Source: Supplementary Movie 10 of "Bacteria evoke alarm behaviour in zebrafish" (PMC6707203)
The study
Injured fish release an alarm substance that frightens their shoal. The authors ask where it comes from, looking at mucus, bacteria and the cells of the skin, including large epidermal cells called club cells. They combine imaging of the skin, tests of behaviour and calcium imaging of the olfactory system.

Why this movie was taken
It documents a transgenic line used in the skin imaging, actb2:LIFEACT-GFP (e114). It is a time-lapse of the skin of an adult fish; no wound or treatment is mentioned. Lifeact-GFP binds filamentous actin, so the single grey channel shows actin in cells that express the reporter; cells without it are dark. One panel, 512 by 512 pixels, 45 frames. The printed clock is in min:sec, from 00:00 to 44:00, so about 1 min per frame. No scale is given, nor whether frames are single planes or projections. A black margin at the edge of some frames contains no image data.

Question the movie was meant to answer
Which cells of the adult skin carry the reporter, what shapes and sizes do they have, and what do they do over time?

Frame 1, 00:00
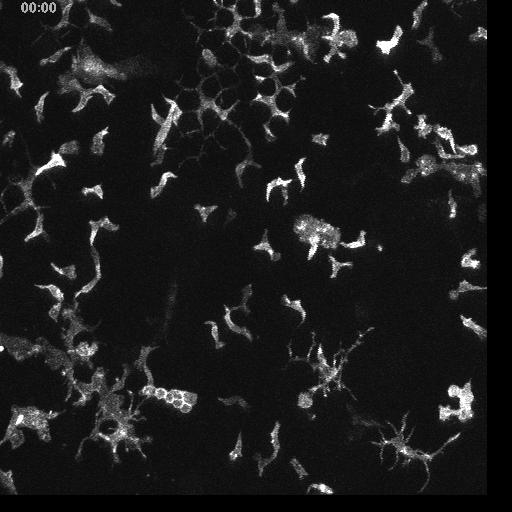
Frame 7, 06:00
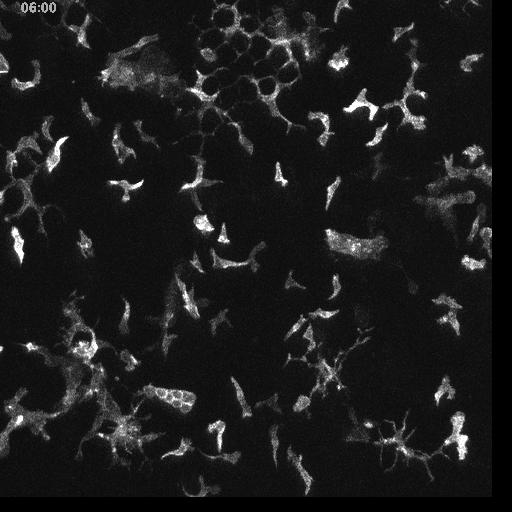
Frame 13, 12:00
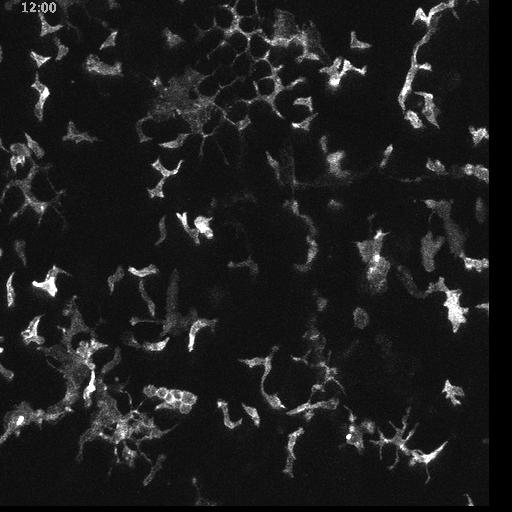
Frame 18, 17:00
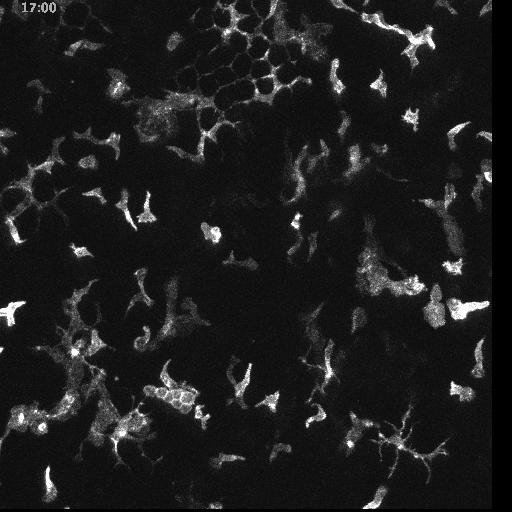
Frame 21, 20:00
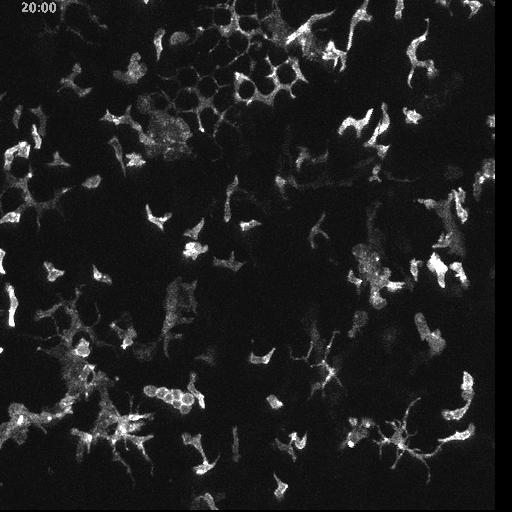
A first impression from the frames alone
A chambered body with small, sharp actin rings holds its architecture for 44 minutes. Its chambers are clearly smaller than the dark profiles in the honeycomb and keep their arrangement while visitors come and go at its edges. Chambers of that size argue against ordinary keratinocytes outlined by one cell. Candidates are a phagocyte packed with long-lived vacuoles or ingested material, a tight group of small labelled cells, or a small sensory or secretory structure. Actin usually leaves a newly formed phagosome within minutes, so persistent rings would be unusual for fresh engulfment and favour cell borders or a specialised compartment. The identity is unresolved.

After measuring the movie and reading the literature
A still cluster of seven small labelled compartments
One small body in living zebrafish skin, divided into seven compartments, stays in place for 44 minutes while fast cells crawl past, and because its compartments are filled with the actin reporter it is most likely a tight group of small labelled cells, although nuclei were not stained to prove it.

The test that would settle identity, counting nuclei per compartment, cannot be run: this movie has one actin channel and no z-stack. What follows separates what is seen from what is inferred, for one body in one fish.

Seen: beside a branched cell at lower left lies a small tapered body with seven compartments edged by actin. It matches its frame-25 appearance in 43 of the other 44 frames, failing only where a bright visitor covers it. Its pattern lasts better than the honeycomb's and far better than that of crawling cells. The first reader's observation is right, with limits. All seven rims pass a strict automatic test in 13 of 45 frames, at least six in 35; the end compartments are weakly ringed. One compartment appears to shift by about 2.5 pixels late on, possibly through visitor overlap.

The compartments are about half as wide as honeycomb profiles, but they are not holes. Their centres exceed background by more than 30 grey levels in 315 of 315 compartment-frames, and none has a gap-like centre-to-wall ratio below 0.35; the same measure finds 46 such gaps among 241 enclosed minima elsewhere. That control is mixed: 160 of the 241 read 0.5 or higher, many probably texture inside labelled cells. It argues against clear vacuoles and against one cell outlining unlabelled neighbours. It does not prove separate cells.

Inferred: a cluster of small reporter-containing cells, about 80% likely, with a patch of epithelial cells the leading identity at about 50%. Using neutrophils in Movie 6 as a rough ruler, compartments are about 7 to 9 micrometres, so size does not exclude small keratinocytes. Stable rings would then be ordinary cell-border actin. Resting leukocytes, a sensory or secretory group, and a phagocyte with labelled cargo remain open. Cause and function are untested.

The paper describes the line as labelling motile cells, 'primarily' in the movie legend; its Lifeact panels show single motile cells, and the supplementary page viewed shows other labels. It does not mention this body. The nearest paper opened describes labelled keratinocyte clones made by transplantation; what remains new is one unidentified non-motile body in this line. No other supplied movie is listed as using the line, so repetition cannot be tested. The finding is real but of low interest.

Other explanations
1) Phagocyte with vacuoles or cargo: about 0.12. Clear vacuoles fit poorly (0 of 315 gap-like readings). Remains possible if cargo carries GFP or reporter-filled cytoplasm lies above and below. It lies next to branched cells that contact it.
2) Aggregate of resting leukocytes: about 0.20, counted inside the cluster's 0.80. Size is near motile cells (103-156 vs 195 px2) and the line labels leukocytes. Against: flat shared walls and no crawling in 45 frames.
3) Small sensory or secretory group (neuromast, Merkel, goblet): about 0.10, also inside the 0.80. Lateral-line hair cells form tight clusters and Lifeact marks Merkel microvilli (PMC9901935). No apical bundle, rosette or pore is visible; plane unknown.
4) One labelled cell outlining unlabelled neighbours, as in the honeycomb: about 0.06. Against: filled chambers; 16 of 18 honeycomb floors are dark.
5) Artefact (drift, splice, gain, debris): about 0.02. Matched in 43 of 44 other frames while neighbours change.

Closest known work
Nearest, opened at passages: PMC3882266. Same: groups of transgene-labelled basal keratinocytes among unlabelled ones in zebrafish epidermis. Differs: made by transplantation or Cre, not seen in e114. Left as new: one compact seven-chambered, non-motile Lifeact-positive body followed for 44 min, identity unproved.
PMC9901935, opened at passages: Lifeact-EGFP Merkel cells and clustered neuromast hair cells. Differs: specific driver, microvilli.
PMC7237208, opened at passages: branched near-stationary Langerhans-like cells and fast metaphocytes. Matches other cells here; no chambered body in passages read.
PMC10110399 and PMC12516128, opened at passages: adult Langerhans cells engulf debris; the latter uses mpeg1.1:Lifeact-mRuby. No long-lived multi-chambered body in passages read.
Searches on variegated beta-actin expression, mosaic clones and phagosome actin gave no direct match; absence from these searches is weak evidence.

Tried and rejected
Watershed gave the outer rim to A and G; replaced by nearest-seed partition. Shared versus outer wall brightness does not separate the rivals. Independent brightening as a test of separate cytoplasm: all chambers rise with the field, uninformative. Enclosed-gap control: detects dark gaps (46 of 241 under 0.35) but is mixed (160 of 241 at 0.5 or more), so it supports 'not clear vacuoles' and not 'separate cells'. Search for a second body: the chambered body is the brightest persistent object (mean 80 above background; others about 67 or less, including one that overlaps the printed clock), and no second chambered one was seen. Phalloidin in Movie 3 shows actin-rich material round small deep cells, not comparable. The claim that actin leaves phagosomes within minutes was not verified.

